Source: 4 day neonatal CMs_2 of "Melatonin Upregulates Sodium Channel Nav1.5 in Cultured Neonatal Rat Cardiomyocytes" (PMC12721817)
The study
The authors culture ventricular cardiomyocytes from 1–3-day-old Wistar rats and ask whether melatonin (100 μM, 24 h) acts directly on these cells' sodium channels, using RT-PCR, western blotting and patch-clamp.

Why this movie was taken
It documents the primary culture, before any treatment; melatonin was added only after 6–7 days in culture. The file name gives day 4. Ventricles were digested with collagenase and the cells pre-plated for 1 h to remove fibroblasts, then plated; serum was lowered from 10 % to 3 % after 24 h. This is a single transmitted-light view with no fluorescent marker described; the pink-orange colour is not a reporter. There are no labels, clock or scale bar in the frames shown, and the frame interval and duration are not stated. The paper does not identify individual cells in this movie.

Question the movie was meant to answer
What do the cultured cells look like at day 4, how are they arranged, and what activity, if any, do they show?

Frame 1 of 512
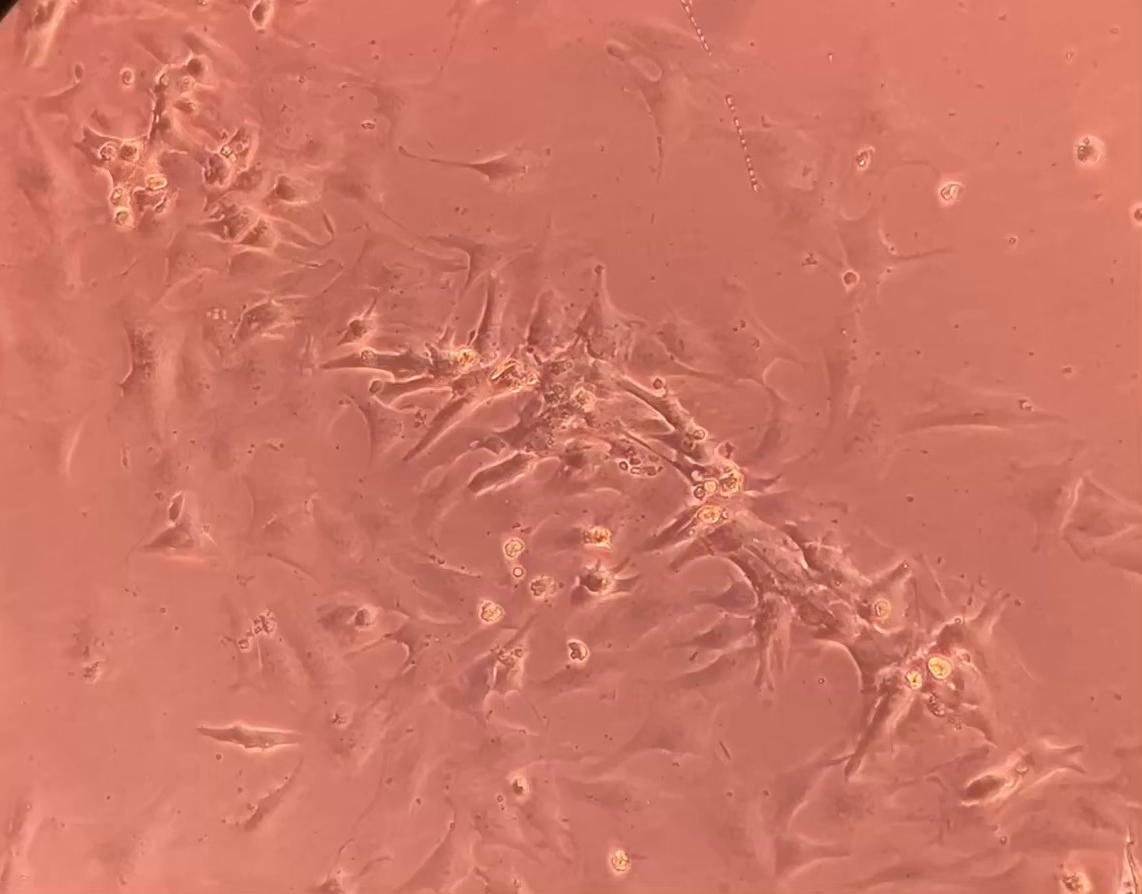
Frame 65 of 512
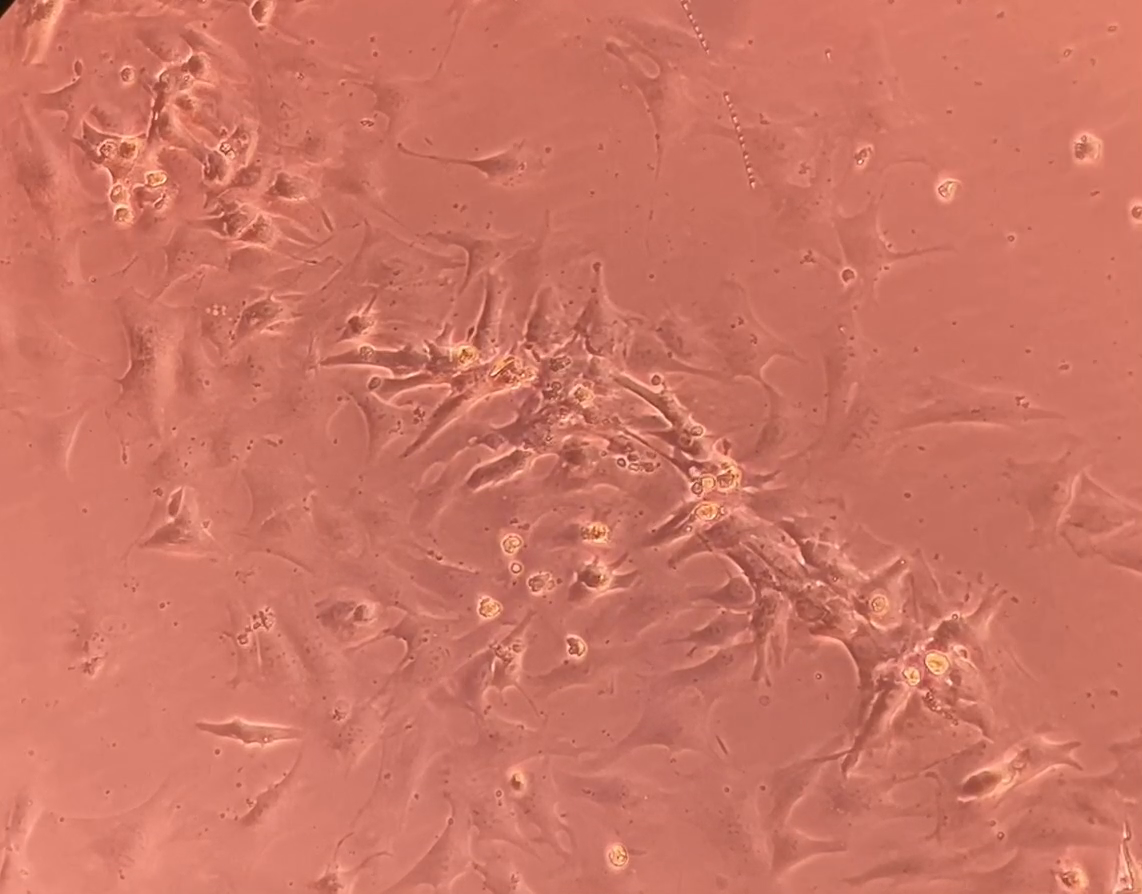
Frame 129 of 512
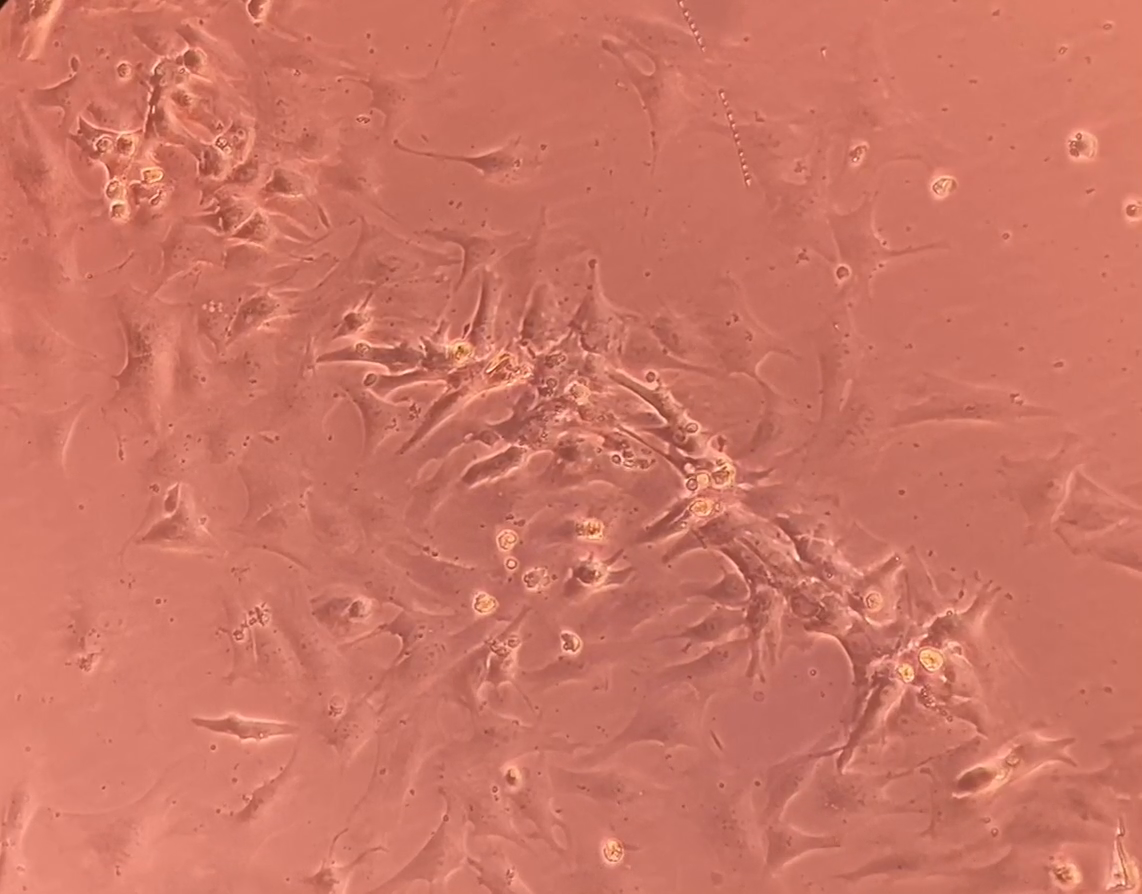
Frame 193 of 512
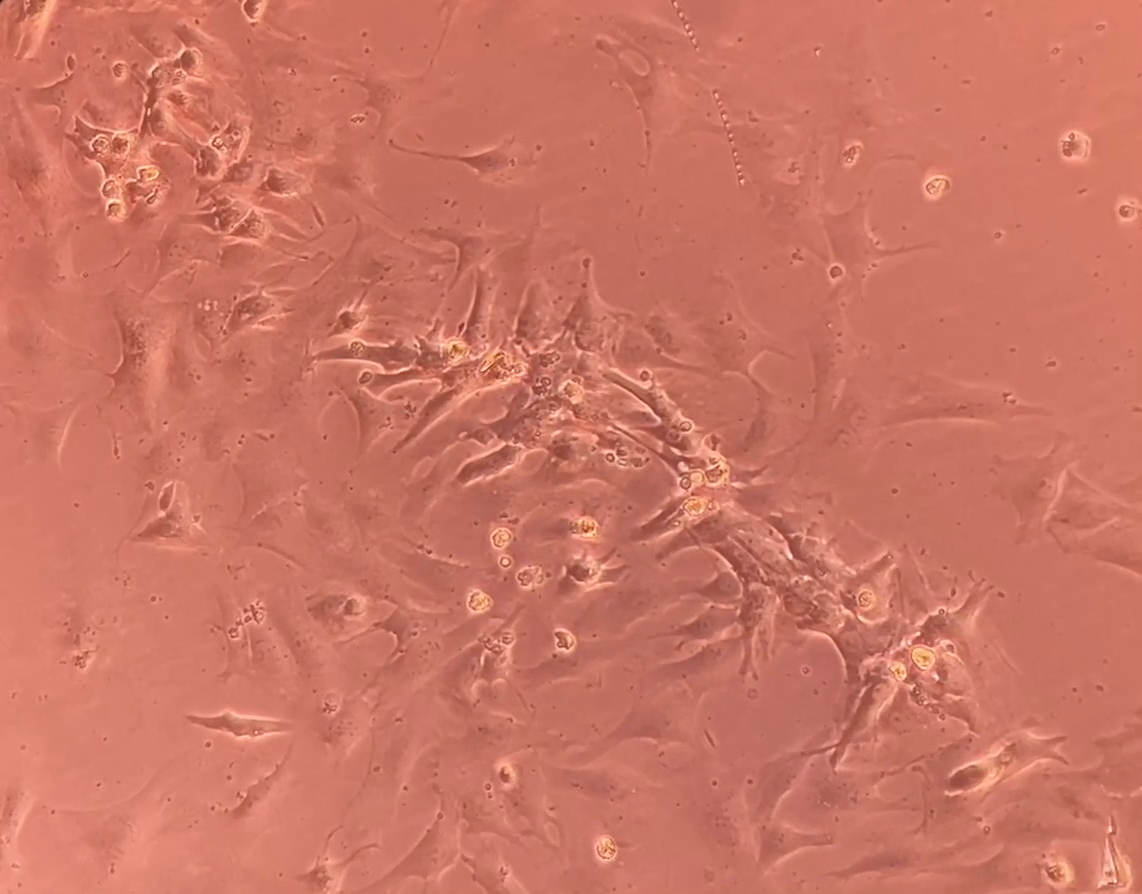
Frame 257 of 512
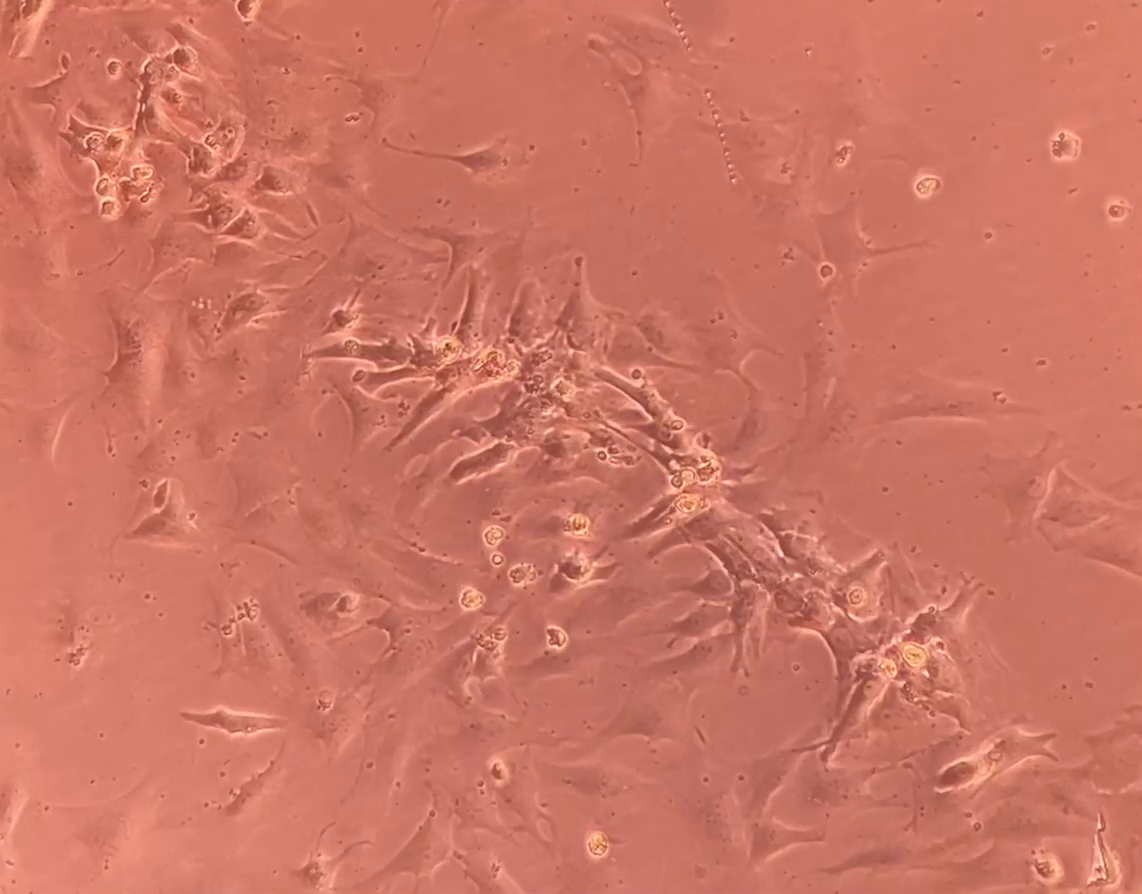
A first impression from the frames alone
The cord stays silent through two cluster contractions, then joins in and never skips again. Seen in frames, using the timings in the notes: the cluster is relaxing at frame 1 and contracts again at about 56, but the cord does not move until about 202. After that it follows every cluster beat (cluster 179, 322, 463; cord 202, 347, 481). Its initial silence of at least 200 frames is much longer than its later intervals of 145 and 134. Inference: cluster beats last about 30 frames to half-relaxation, so the beat ending near frame 5 probably began about 25 frames before the movie. That makes the early cluster interval roughly 80 frames, then 123 and about 142. The cord begins to respond only once the cluster slows, the pattern expected of rate-dependent block at a weak link: it fails when beats come close together and conducts when cells have longer to recover. Sodium-channel recovery, the study's subject, is one candidate limit. The alternative is a cord pacemaker that was paused at first and started by chance near a cluster beat.

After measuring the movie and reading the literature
Heart-cell cord starts beating late beside cluster
In one clip of newborn-rat heart cells, a long cord of cells did not respond to the first cluster beat filmed, then beat shortly after each of the next three, but the clip is too short to tell whether the cluster drove it or it simply started its own rhythm.

No test of cause is possible here: the movie has no voltage signal, pacing, drug or known frame rate, and holds one cluster-cord pair with three cord beats. What can be said is about timing.

The cluster at top left starts four beats, at frames 55.7, 178.8, 321.3 and 462.5. A branching cord across the middle starts three, at 201.1, 346.9 and 480.3. It is silent after 1 of 4 cluster beats and moves after 3 of 4. The silence is genuine: in frames 15-195 the cord never steps by more than 8 % of a beat, while the same kind of measurement recovers 3 of 3 real beats. The cluster was also relaxing at frame 1, from a beat begun about 25-31 frames earlier, making the next interval about 81-88 frames (inference). The first reader's observation holds.

The explanation offered, rate-dependent block, is weaker. The one failure with an estimable interval fits, but the lag is not longest after the shortest answered interval: 22.3 frames after 123, then 25.6 and 17.8 after about 142. Changing the onset threshold does not alter this. Cord intervals (145.8, 133.4) do not track cluster intervals (142.5, 141.2). All parts of the long cord start within about 1.5 frames, yet the shorter gap goes with 18-26 frames. At an assumed 30 frames/s that is 0.6-0.85 s, against milliseconds to tens of milliseconds across published fibroblast bridges.

A chance start of an independent cord remains hard to dismiss: a rough simulation gives such closeness in 0.7-5 % of cases, with a window chosen afterwards. I lean to a cord with its own pacemaker, weakly influenced by the cluster, at 45 %. A mechanical pull is unlikely: at 4 of 4 cluster beats the near cord moves no more than in quiet windows. The lower cord does shift at frame 463, but so does empty background, so I do not count it.

The paper describes small contracting clusters on day 4 and whole-culture synchrony by days 6-7; its day-7 movie beats as one sheet, 2 of 2 beats. None of its three figures plots beat timing. Loss and recovery of synchrony across a fibroblast was measured in PMC3123623. This is a clean but very short example of a known kind, and it says nothing about sodium channels.

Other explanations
1. Rate-dependent block at a weak link (first reader). For: the 1 of 1 unanswered beat with an estimable preceding interval follows about 81-88 frames; 3 of 3 answered beats follow 123-142. Against: one failure only, its interval partly inferred from before the movie; the delay is not longest after the shortest answered interval (22.3 after 123; 25.6 and 17.8 after about 142), although decremental conduction predicts that, and this holds at all five thresholds; the cord was long rested, so any limit would lie in bridge cells, where this measurement resolves no conduction. Sodium channels: not tested at all. About 12 %.
2. Independent cord pacemaker starting by chance. For: cord intervals shorten 145.8 to 133.4 while the cluster holds at about 142; near-simultaneous cord onset with no near-to-far order. Against: 3 of 3 beats soon after the cluster (rough probability 0.007-0.05, post hoc). About 33 %.
3. Mechanical trigger. For: cord onset falls near the end of the cluster's plateau; mechanical triggering is argued for heart fragments (PMC7552607). Against: the near end of the cord moves 0.097, 0.057, 0.062 and 0.111 px at the 4 cluster beats, within the null range 0.064-0.119 (one value lower), against 0.36-0.43 in cord beats. A pull below this sensitivity is not excluded. About 5 %.
4. Off-frame source driving the cord. For: cord reaches to the lower right. Against: no far-to-near order resolved. About 5 %.
5. Artefact (drift, focus, splice). Rejected for the cord beats: 3 of 3 have the same local pattern while background moves 0.07-0.20. The field-wide shift near frame 463 is an artefact and is not counted.

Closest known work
Nearest: PMC3123623 (opened): two cardiomyocytes joined through a fibroblast lose and regain synchrony; asynchronous spells under 30 beats, synchronous spells lengthening, no asynchrony seen at 6 h. Same: incomplete coupling across non-myocytes, switching between unsynchronized and synchronized beating. Differs: designed chambers, many beats, delays of about 1-11 ms. Left as new here: only the example itself, one multicellular cord silent for at least 200 frames and then beating after 3 of 3 cluster beats with a long lag.
PMC7552607 (opened, passages): paired chick heart fragments reach 1:1 synchrony, with 1:n stages; cites latency falling from 200 ms to 1 ms and argues mechanical motion contributes. Differs: touching fragments.
PMC5081362 (opened, passages): simulated myofibroblast inserts give 18-67 ms delays and block beyond 1.2 mm; cites culture work bridging 300 µm. Differs: model; no driver-rate dependence in the passages read.
PMC8178324 (opened for three search words only); PMC8313529 and PMC4452796 (not opened; titles and openings only): cluster synchrony, mechanical communication, unstable activity in neonatal monolayers.

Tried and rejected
Hidden cord contraction after frame 56: none above 0.05-0.08 of a beat. Direction of spread in the cord: not resolved. Mechanical pull on the near cord, 4 of 4 cluster beats against ten null windows: none above null (a check had tested 3). Onset-method dependence: delays hold at five thresholds, although at the 10 % level the frame-321 cluster onset reads about 2 frames early. Lower-cord motion at frame 463: shared by background, rejected. Frame rate from flicker and particle motion: inconclusive; no original file to inspect. Incomplete cord relaxation after its first beat: not pursued, controls drift too. Searches for rate-dependent block in neonatal cultures and intermittent coupling of aggregates: no closer match.

